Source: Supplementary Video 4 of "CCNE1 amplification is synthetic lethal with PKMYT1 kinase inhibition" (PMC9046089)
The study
The authors work with human cells that make too much cyclin E (CCNE1), as some tumours do, and test what happens when the kinase PKMYT1, which restrains the mitotic kinase CDK1 by phosphorylating it on Thr14, is blocked with the drug RP-6306.

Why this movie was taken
It is one of four matched movies (parental or CCNE1-high cells, without or with drug) used to follow the cell cycle of single cells. Here: CCNE1-high (clone C3) FT282-hTERT TP53 R175H fallopian tube cells in 500 nM RP-6306, filmed from immediately after drug addition. Single grey panel: PCNA chromobody fused to TagRFP, which binds the replication protein PCNA; its pattern in the nucleus, together with nuclear envelope breakdown, was used to stage cells. Wide-field, deconvolved, maximum projections of 7 sections 2 µm apart; one frame every 10 min for 23 h. No printed clock or scale bar; methods give 0.330 µm per pixel, but the file may be rescaled. The final frame is not live: the same field fixed and stained for γH2AX, a DNA damage marker.

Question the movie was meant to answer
How do these cells progress through the cell cycle and mitosis in the drug, and what is their γH2AX signal at the end?

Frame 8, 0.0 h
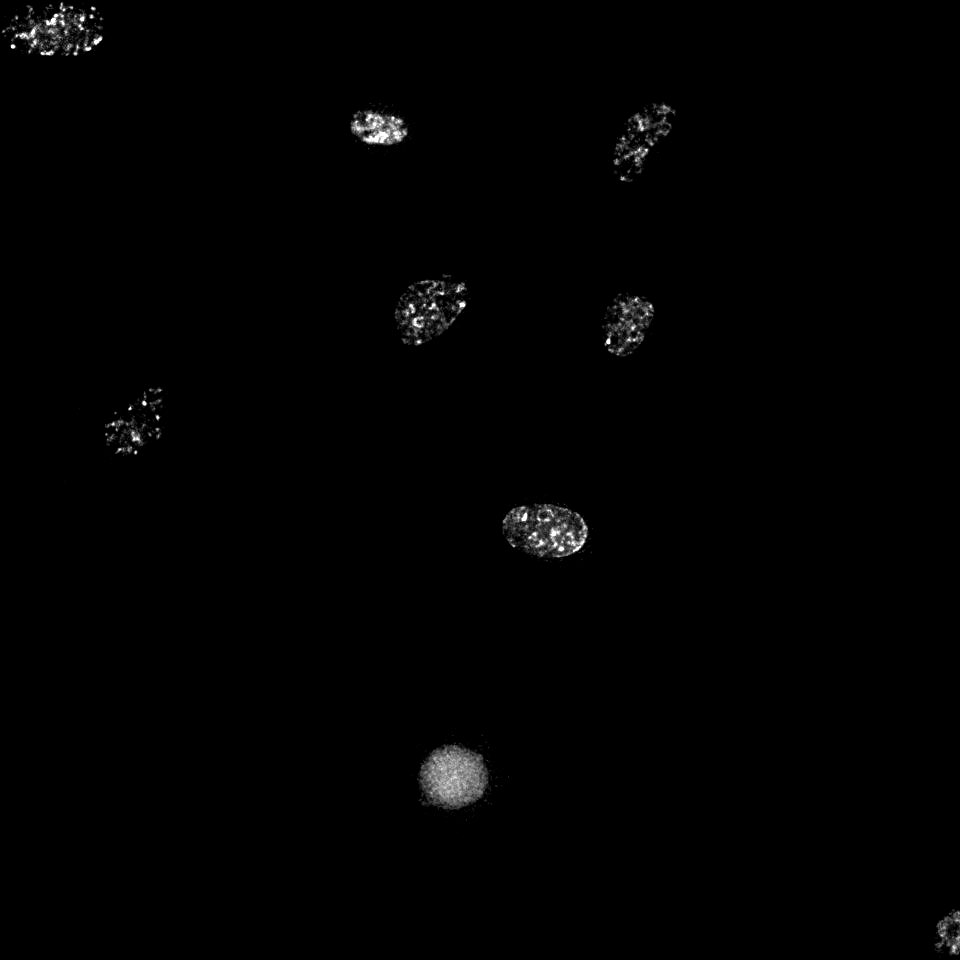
Each cell carries a chromobody that binds PCNA, the sliding clamp that holds DNA polymerases on replicating DNA, so its pattern reports where and when the genome is being copied. Cyclin E with CDK2 drives cells into S phase, and an excess is known to cause unscheduled origin firing and replication stress. Such cells depend on keeping CDK1 off until copying is finished. WEE1 does this through Tyr15 and PKMYT1 through Thr14. RP-6306 has been blocking PKMYT1 for a little over an hour here, because seven 10-min frames precede this one, and the movie tests whether these CCNE1-high, p53-mutant cells still complete S phase before mitosis.

At this point most nuclei look to be replicating, with PCNA gathered in foci. Several hold many scattered foci, while the nucleus near the centre has coarser patches and arcs, and the one below it has a bright rim and a ring probably around a nucleolus, which suggests mid to late S phase. Deconvolution can exaggerate graininess, so the exact stage needs later frames. The round cell below them has even signal with no foci or nuclear boundary, as expected of a mitotic cell. Its nucleus was smooth with dark nucleolar gaps, as in G2, until its envelope broke down about 20 minutes ago. It therefore entered mitosis in the drug but with S phase apparently finished, and serves as the reference for a mitosis in the normal order.

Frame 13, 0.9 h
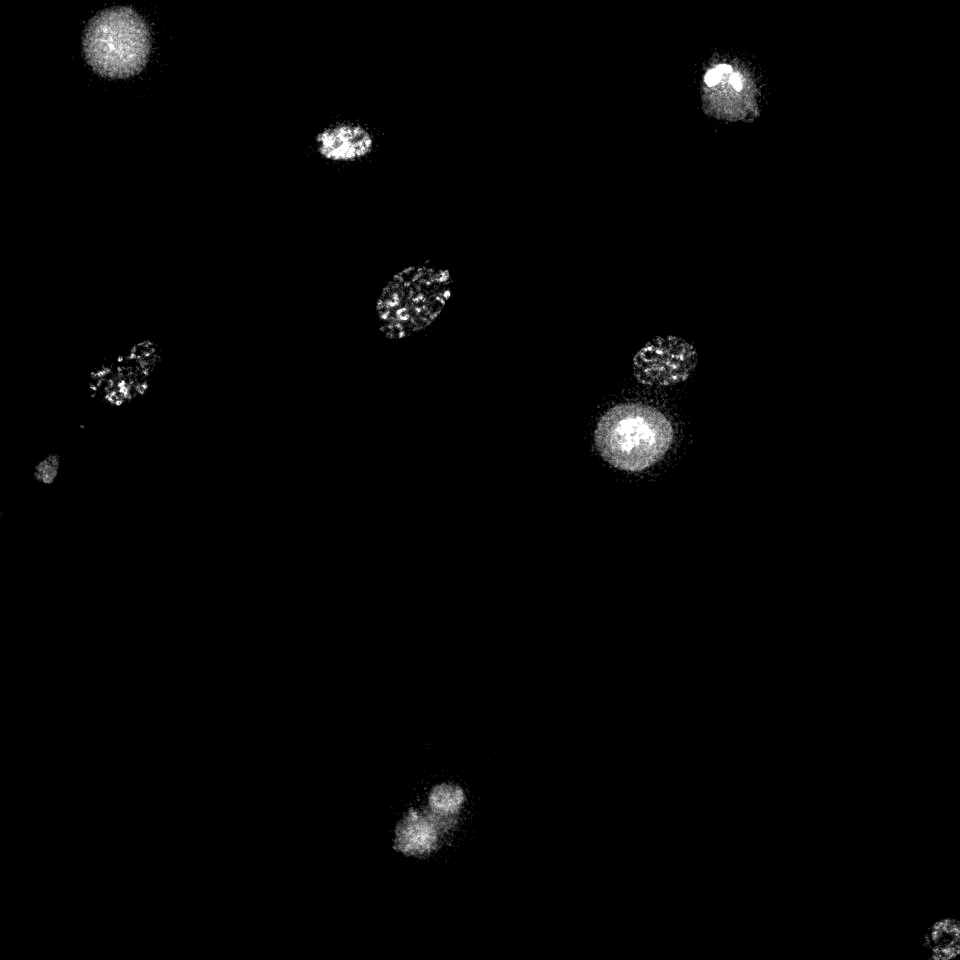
At least two cells enter what looks like mitosis directly from a replicating state, within about two hours of the PKMYT1 block. The nucleus with the rim and ring still holds PCNA foci at 0.2 h, but by 0.4 h its reporter has spilled through the cell while a bright clump remains, which then opens into an irregular mass inside a round cell. The nucleus beyond it does much the same between 0.5 and 0.7 h.

Envelope breakdown normally follows PCNA unloading, so the bright masses are probably compacting chromatin with replication clamps still attached. Without Thr14 phosphorylation, CDK1 probably crosses its activation threshold before forks finish. Apoptotic condensation is an alternative, especially for the second, lopsided cell. A third focus-bearing nucleus probably gives the round cell with mostly diffuse signal, though it was partly lost at the field edge.

The cell already in mitosis, which had no PCNA foci when it entered, splits into two by 0.4 h, about 40 minutes after its envelope broke down. Division itself therefore still works in the drug when S phase comes first. The other nuclei keep their foci, so the response is uneven.

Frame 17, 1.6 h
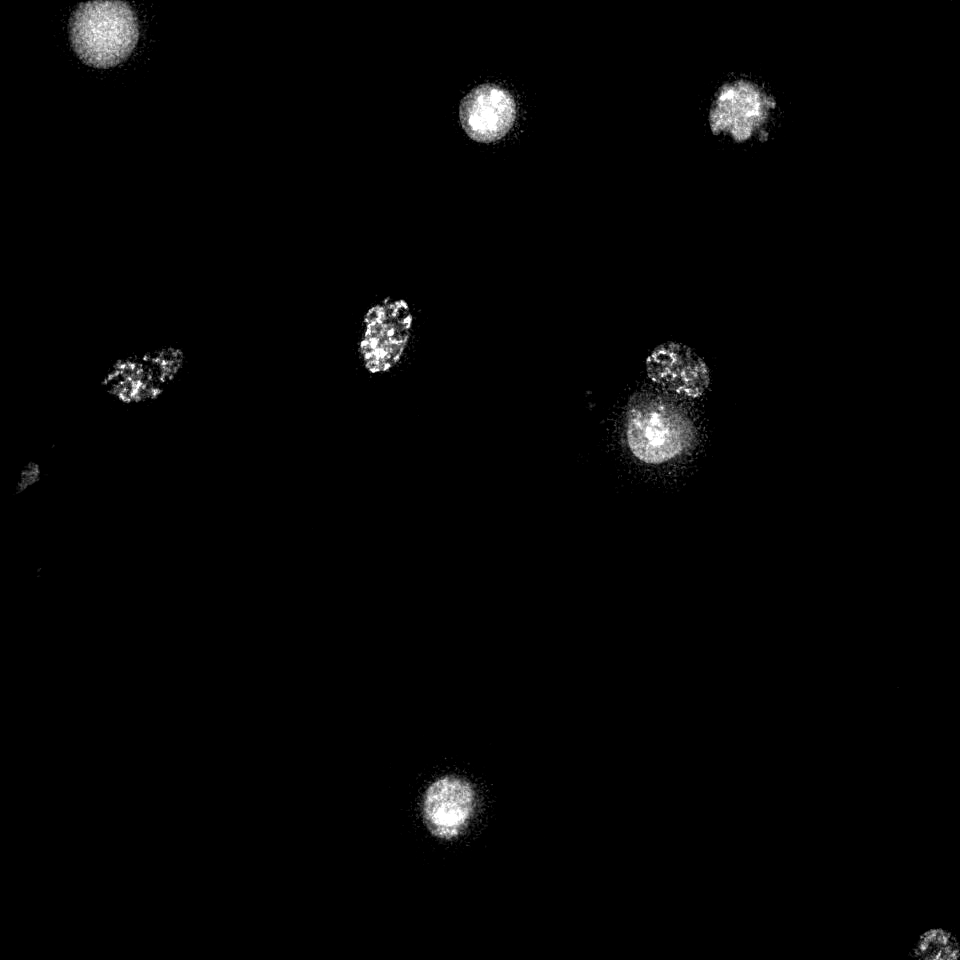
Another cell goes from replicating to mitosis-like within about 20 minutes, strengthening the case that CDK1 fires before S phase is finished. The small nucleus beyond the central one still holds dense PCNA foci at 0.9 h, shrinks and brightens at 1.1 h, and by 1.2 h has released reporter around a bright clump. The central nucleus may be next: it is contracting while its foci coarsen and brighten, which probably reflects chromatin compaction with clamps still loaded.

The cell that entered first does not form a tidy plate. Its mass breaks into scattered clumps by 1.4 h, then gathers and dims, as expected if under-replicated chromosomes fragment while PCNA slowly unloads. The second, lopsided cell loses its clump and blebs by 1.4 to 1.6 h, so death or a failed mitotic exit is possible.

The two daughters of the earlier division slide over each other in projection, but two overlapping outlines can still be traced, so that division probably held. The remaining nuclei keep replicating.

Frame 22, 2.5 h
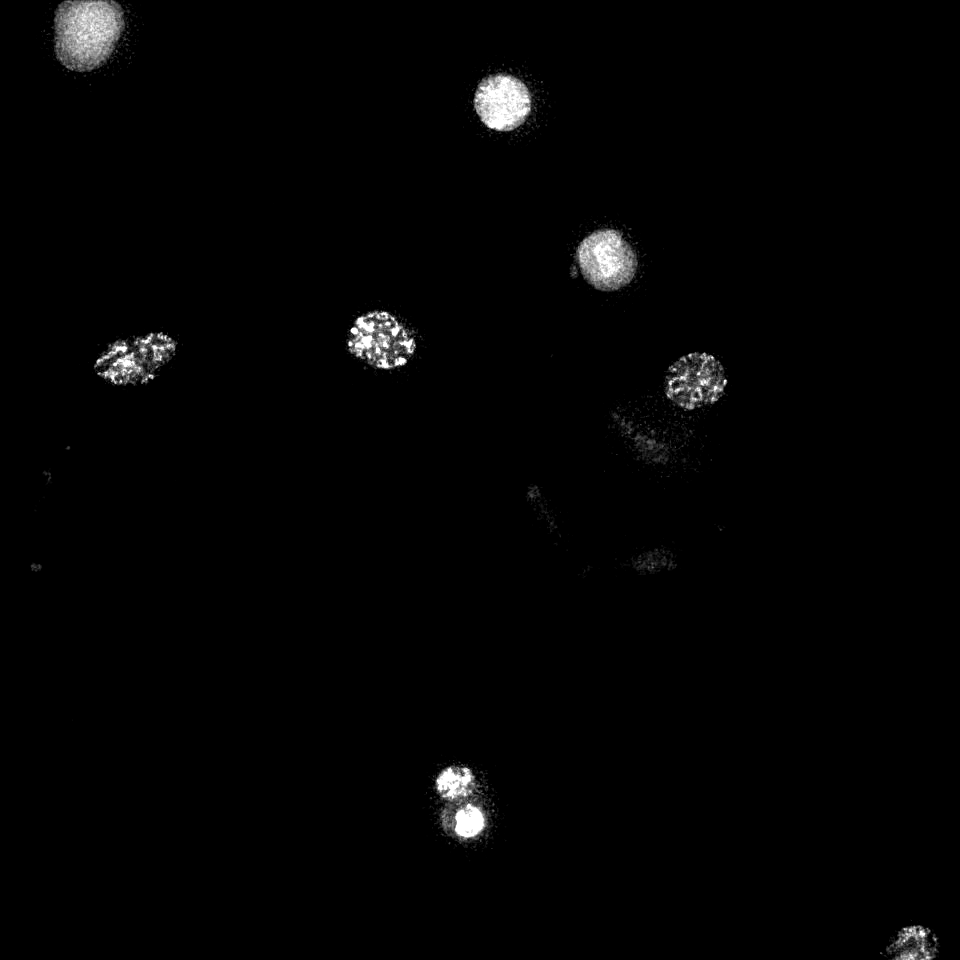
Cells already forced into mitosis are diverging in fate, while no further replicating nucleus breaks down. The rounded cell touching the right-hand S-phase nucleus loses its bright centre between 1.6 and 1.9 h and leaves a thin, dim patch, with faint signal at what look like distant cell margins. It has probably flattened without dividing or re-forming a bright nucleus, although rupture and leakage could also dim it.

The two lowest daughters brighten while overlapping, then part by 2.1 h as two small, dense nuclei, each in faint cytoplasm. They are probably importing reporter and starting to load PCNA, because by 2.5 h one is clumped like a nucleus in S phase, only about two hours after division. Excess cyclin E is known to shorten G1, which fits, though condensation in dying daughters remains possible. The blebbing cell instead travels toward the centre and is smoother and round by 2.5 h, so it has not yet died. The two uppermost cells stay round; one loses its clump as its signal evens out, probably through PCNA unloading, suggesting a prolonged mitosis.

The central nucleus weakens my prediction of imminent entry: it becomes rounder but keeps coarse PCNA foci, so it is probably still replicating.

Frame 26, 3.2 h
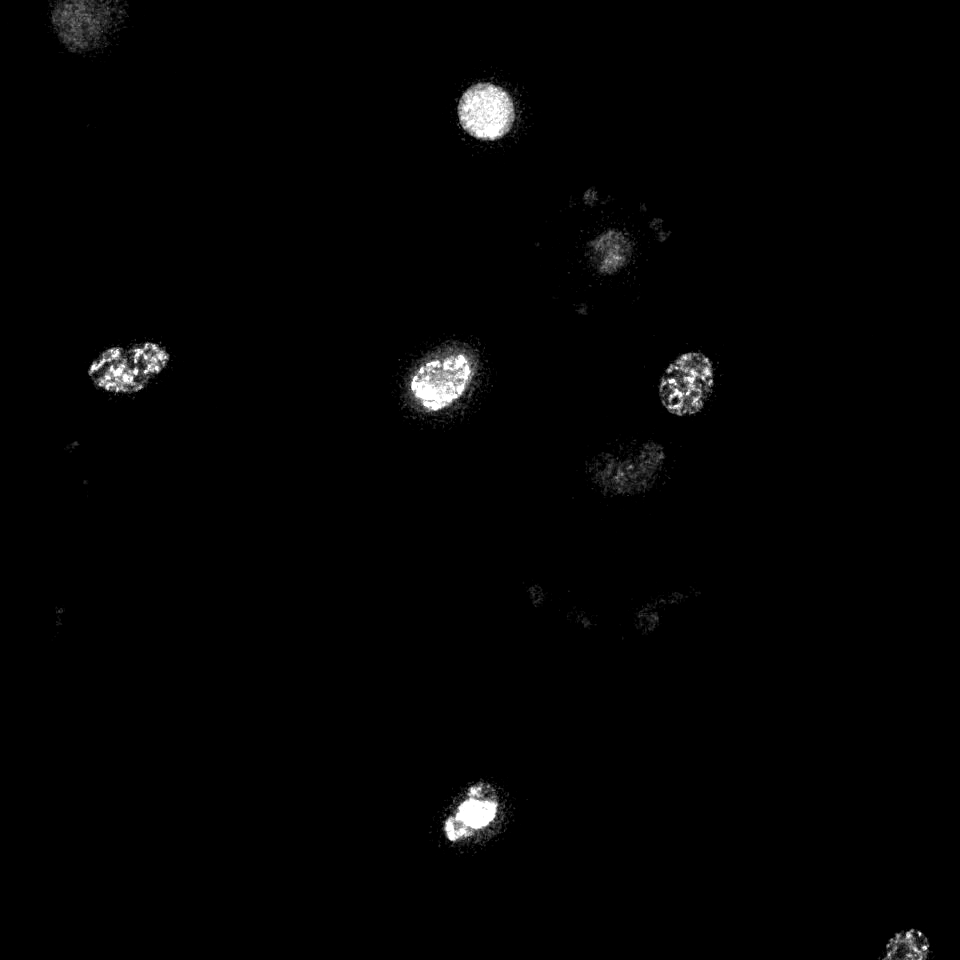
The central nucleus finally breaks down while still loaded with PCNA, so the premature mitosis I predicted came, only later. Its foci merge into larger clumps by 3.0 h, and by 3.2 h reporter has spilled into a halo around a bright mass. CDK1 probably took this long to cross its threshold, perhaps because WEE1 still phosphorylates Tyr15.

The once-blebbing cell leaves its rounded state without dividing. It spreads from 2.6 h, leaving one small, nucleus-like body and faint patches at what are probably ruffling margins. The cell beside the right-hand S-phase nucleus looks similar, its dim patch now an oval while its margins keep shifting, so rupture is less likely than I suggested. Both probably re-formed a nucleus after failed segregation. The corner cell also dims, probably flattening without division after more than two hours of mitosis, while its round neighbour stays mitotic-like.

The two lowest daughters lie over one another as one lobed, dense mass, so neither can be staged here. The right-hand nucleus forms coarser foci and rings, suggesting continued S-phase progress.

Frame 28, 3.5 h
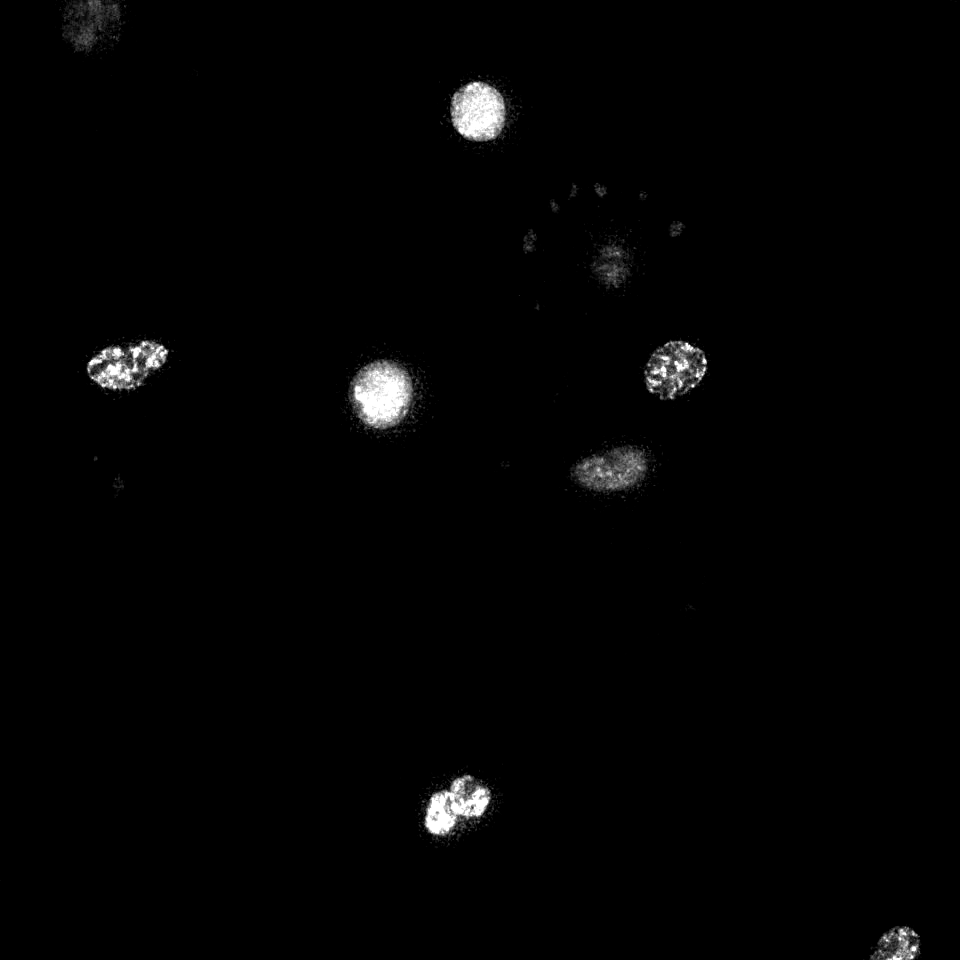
The central cell carries its premature mitosis forward, its chromatin reorganising within 20 minutes of envelope breakdown. By 3.3 h the PCNA-bearing mass has become ragged and clumped inside a rounding cell, and by 3.5 h the signal fills the cell more evenly, with only a few bright patches toward one side. PCNA is probably now unloading from condensed chromosomes, late relative to mitotic entry.

The cell beside the right-hand S-phase nucleus gains a brighter, sharper oval, which supports a re-formed nucleus importing reporter after failed division. The once-blebbing cell differs: its margins spread wider while its central body fades, so a restored nucleus there is less certain.

The lowest daughters come apart into two touching nuclei, both coarsely patched with PCNA, so both appear to be in S phase about three hours after they were born. Either G1 was very short or they began copying almost at once. The round upper cell remains undivided, consistent with prolonged mitosis, while the remaining focus-bearing nuclei keep replicating.

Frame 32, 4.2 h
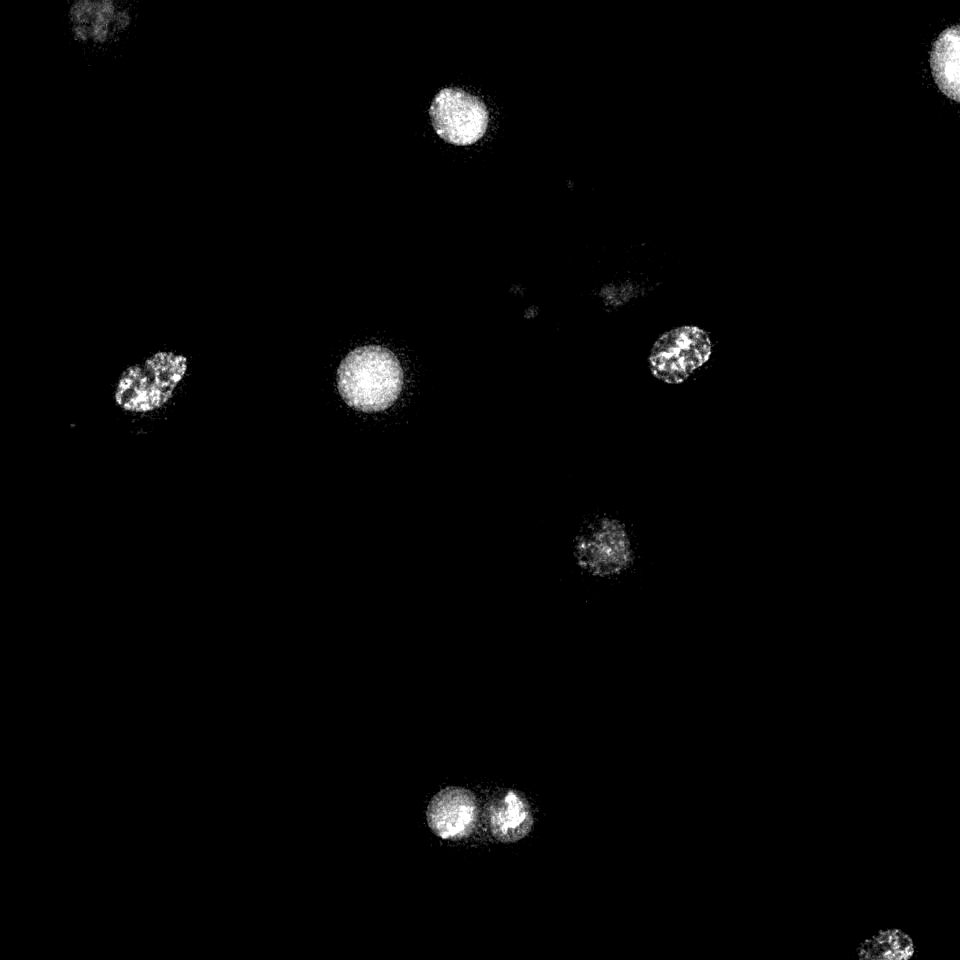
The lowest pair now enters what looks like premature mitosis almost together, with PCNA apparently still loaded. Their textured nuclei compact into dense masses by 3.7 h, then release reporter by 3.9 h, and each clump sits inside its own round cell by 4.0 h, one dispersing slightly sooner. Sisters born little more than three hours earlier probably share replication timing and CDK1 level, which could explain the synchrony, though death after entry remains possible.

A cell arriving at the upper edge shows a similar sequence, its compact mass giving way to diffuse reporter. The central cell's signal is even from 3.7 h, so clamp unloading probably took about half an hour; it stays round and undivided, as does the upper cell. The flattened corner cell begins to show a cluster of small bodies in place of one nucleus, probably micronuclei.

The dim oval nucleus migrates as expected of a spread, living cell, then rounds, dims and turns speckled by 4.2 h: either new replication foci or renewed nuclear breakdown. The right-hand nucleus's coarser patches suggest later S phase.

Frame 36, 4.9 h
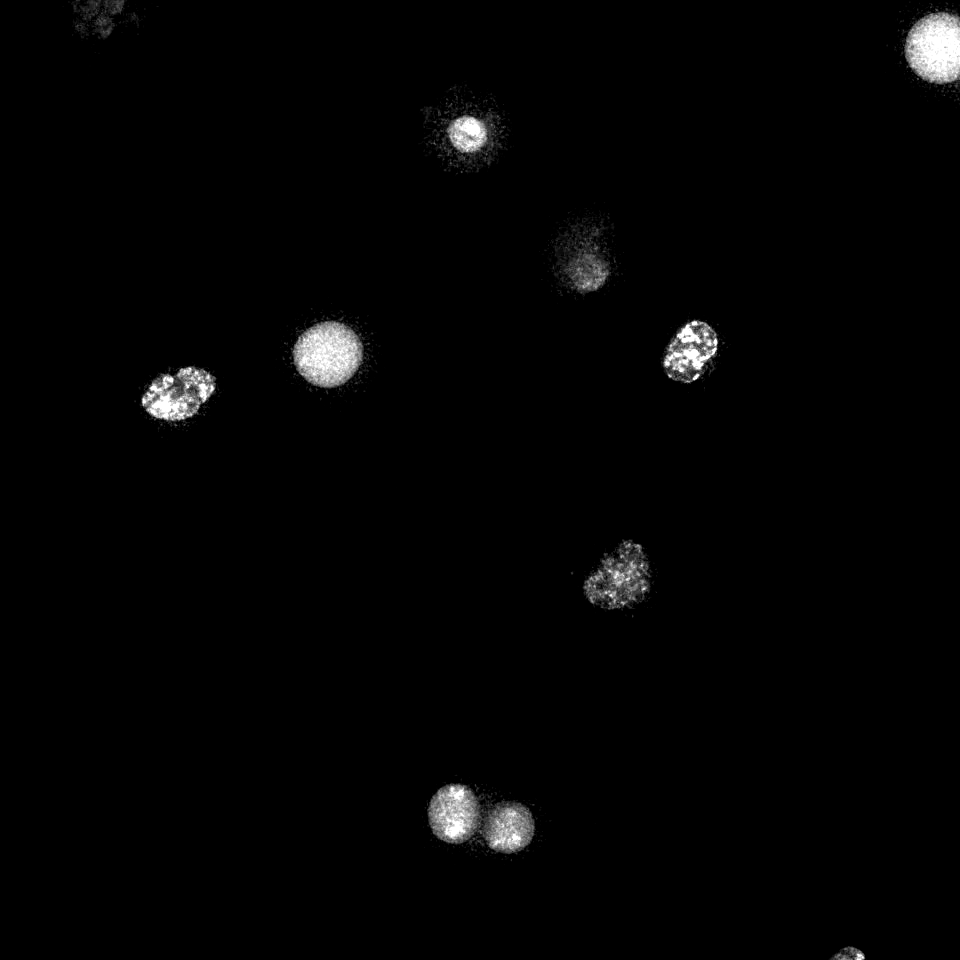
The cell held round near the upper edge leaves its stalled mitosis violently and without dividing. Its cortex blebs from 4.4 h, it contracts and brightens by 4.6 h, and by 4.9 h a small dense body sits in a faint halo. That fits apoptosis after prolonged arrest, but the once-blebbing cell later spread, so slippage with the reporter gathering into one small nucleus remains possible. That earlier cell now rounds up again as a dim body in haze, so its survival is uncertain.

The speckled nucleus below brightens, becomes lobed and keeps fine PCNA foci, which argues against the renewed breakdown I considered at 4.2 h. It is probably a misshapen nucleus, re-formed after failed segregation, that is loading PCNA for replication or DNA repair.

The lowest pair lose most of their clumped PCNA but remain round, while the central cell is still undivided about 1.7 h after envelope breakdown. The left nucleus keeps replicating; the right-hand one's merging patches suggest late S phase or the start of premature compaction.

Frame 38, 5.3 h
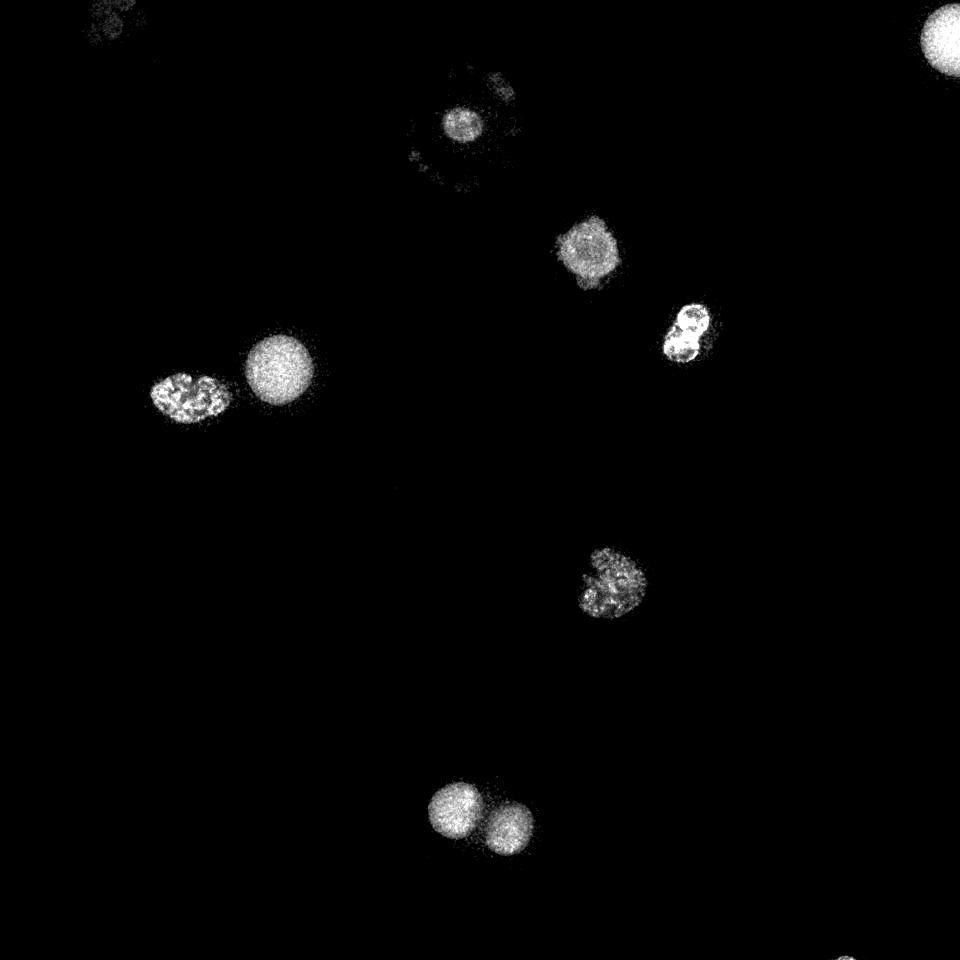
The cell near the upper edge survives its stalled mitosis and exits without dividing. Its faint halo spreads into a broad ring of patches, probably ruffling margins, around one small, nucleus-like body. This favours mitotic slippage over the apoptosis I suggested at 4.9 h, though that body dims, so reporter import may be incomplete. The once-blebbing cell goes the other way: by 5.1 h it has contracted into a brighter, rough-surfaced body with a darker centre at 5.3 h. Renewed blebbing suggests cortical contraction, either early death or unstable mitotic-like rounding.

The right-hand nucleus pinches into two bright, rimmed lobes with PCNA still concentrated. Premature chromatin compaction is the likeliest cause, but reporter has not clearly flooded the cell, so envelope breakdown is not established.

The lowest pair lose nearly all their PCNA patches by 5.3 h, over an hour after breakdown and more slowly than the central cell, which is still round and undivided after about 2 h. The left and lobed nuclei keep their foci.

